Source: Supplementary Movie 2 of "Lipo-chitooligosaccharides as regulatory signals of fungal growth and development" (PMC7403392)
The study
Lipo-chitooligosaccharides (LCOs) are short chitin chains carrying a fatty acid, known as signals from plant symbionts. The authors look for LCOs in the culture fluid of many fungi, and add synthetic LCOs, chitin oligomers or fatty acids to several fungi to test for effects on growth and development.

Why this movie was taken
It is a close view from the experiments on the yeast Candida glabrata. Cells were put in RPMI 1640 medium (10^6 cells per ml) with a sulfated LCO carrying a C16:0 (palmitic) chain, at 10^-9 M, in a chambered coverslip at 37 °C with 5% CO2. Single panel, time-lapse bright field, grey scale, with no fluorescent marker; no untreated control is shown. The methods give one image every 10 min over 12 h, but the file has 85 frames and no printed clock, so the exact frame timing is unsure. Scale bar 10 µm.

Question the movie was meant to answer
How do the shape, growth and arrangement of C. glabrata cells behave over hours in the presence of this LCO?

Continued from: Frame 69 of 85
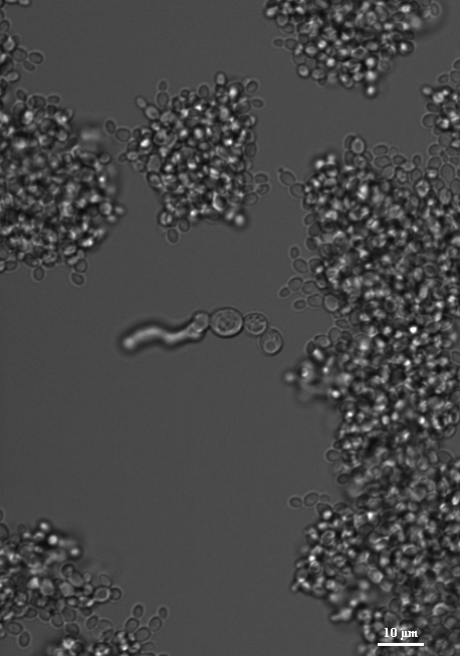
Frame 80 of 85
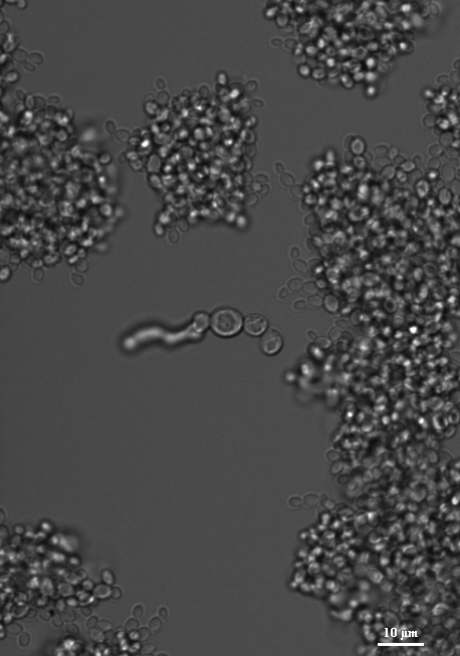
The population is now close to arrest, with most visible cells neither budding nor separating. Over eleven frames, about two of the earlier doubling times, the free rows and rim cells of the families kept essentially the same members, including the two-cell row above the lowest cluster. At least two cells are exceptions: the one facing the isolated cluster and one on the bridge beside the central trio. The knob on each, about 1 µm at frame 69, has become a bud roughly 2 µm long, growth that took only two or three frames early on. Slow biosynthesis from depleted or acidified medium would explain this. Budding yeasts short of nutrients typically stop unbudded in a G1-like quiescent state, but bright field cannot show that here, and the crowded interiors remain unreadable.

The elongated daughter line and its three large relatives are also unchanged, so its halt has lasted.

A cell appeared abruptly at the left cluster's lower edge, and an outer pair on the isolated cluster folded inward, probably by tipping on flexible contacts. No cluster disperses, so attachment outlasts growth.

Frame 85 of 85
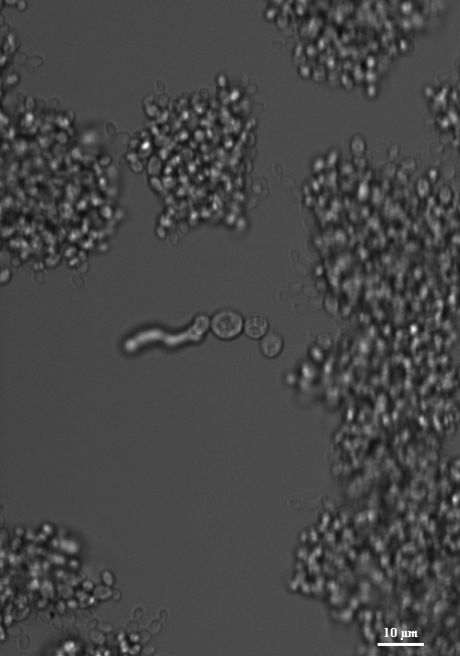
The yeast families are in sustained near-arrest: over these last five frames, almost one early doubling time, no rim cell makes a clear new bud and none detaches. The two-cell row above the lowest cluster and the free cells below the left cluster keep the same members. The elongated daughter line stays at about 19 µm, and its three large relatives remain unbudded. The sudden stretching of cells in the final frame is motion or focus blur, not elongation, because earlier frames show short ovals.

The large cells' internal granules look rearranged from frame to frame while their walls stay still. This may be particles drifting in a fluid vacuole, so halted growth need not mean death, though small focus changes could contribute.

Overall, the cells multiplied by yeast-form budding, stayed attached as branched clusters, then slowed together, probably through nutrient depletion or acidification. Only one unusual line elongated; without an untreated control, neither that nor the clustering can be assigned to the LCO.

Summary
*C. glabrata* multiplied here by yeast-form budding: a mother directs wall growth to one site, swells a daughter there, then cuts the septum between them. In this movie separation lagged behind budding. Times assume 10 min per frame.

In the first 1.5 h (frames 1–9), settled single cells and pairs budded, and mothers, then a daughter, budded again before earlier daughters left. By about 3 h (frame 20) one trio had become a dozen cells, doubling roughly hourly. Families then branched, thickened and met (frames 28–50, about 4.5–8 h), with attached rows sometimes swinging abruptly. Cells remained short ovals.

One group behaved differently. A daughter born in it at about 2 h swelled from 4.4 to about 7 µm between frames 20 and 37 without budding, then made an outgrowth that lengthened to about 19 µm and stopped by about 10 h (frames 38–60). The families' spread slowed over the same period, from about 5% of one cluster's footprint per frame before frame 40 to about 1% after, and was near arrest by frames 80–85, possibly through nutrient depletion or acidification.

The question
The movie partly answers the question. It clearly describes behaviour in LCO-treated medium: compact buds (frames 3–9), attached branching families (20–33), merging and thickening clusters (28–50), and slowing (from about 40). Outlines stay oval in nearly all readable cells, although crowded interiors are obscured.

Frames 38–60 show one line elongating by growth at its far end. The authors call this a pseudohypha, and the constricted base agrees, but no septum is resolved, so one long cell or a chain is possible.

The movie cannot show whether the LCO caused elongation, swelling, attachment or any growth rate. The study is cited elsewhere as finding more pseudohyphae with C16:0 sulfated LCO [PMC10512320], but nitrogen starvation and carbon dioxide are also reported triggers in this species [PMC6407134], and these cells were kept in 5% CO2. Untreated and chitin-oligomer or palmitic-acid controls at the same CO2, with many fields scored, are required.

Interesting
First, swelling preceded elongation: the daughter roughly quadrupled in volume before her first bud, then stopped widening as the outgrowth began (frames 20–46). The companion film, with another sulfated LCO, shows the same order, so a contaminant is unlikely. Growth continuing through a cell-cycle delay, or higher ploidy, could explain it. Following nuclei and septins and measuring DNA content would separate these.

Second, families stayed attached after growth slowed (frames 69–85), while whole rows swung within one frame. Incomplete septum cleavage leaving a flexible hinge is likely; loss of the separation factor Ace2 is known to make this species aggregate [PMC6407134]. Adhesins may contribute. Calcofluor staining of septa, brief chitinase treatment and adhesin or septum-hydrolase mutants would test this.

Third, the elongated line slowed from frame 54 and halted by about frame 60 with open space ahead, while rim cells still made occasional slow buds (58–80). A shared environmental limit is plausible, though one line is weak evidence. Perfusing fresh medium after arrest, with pH and glucose measured and a viability dye, would show whether growth resumes and which factor limits it.

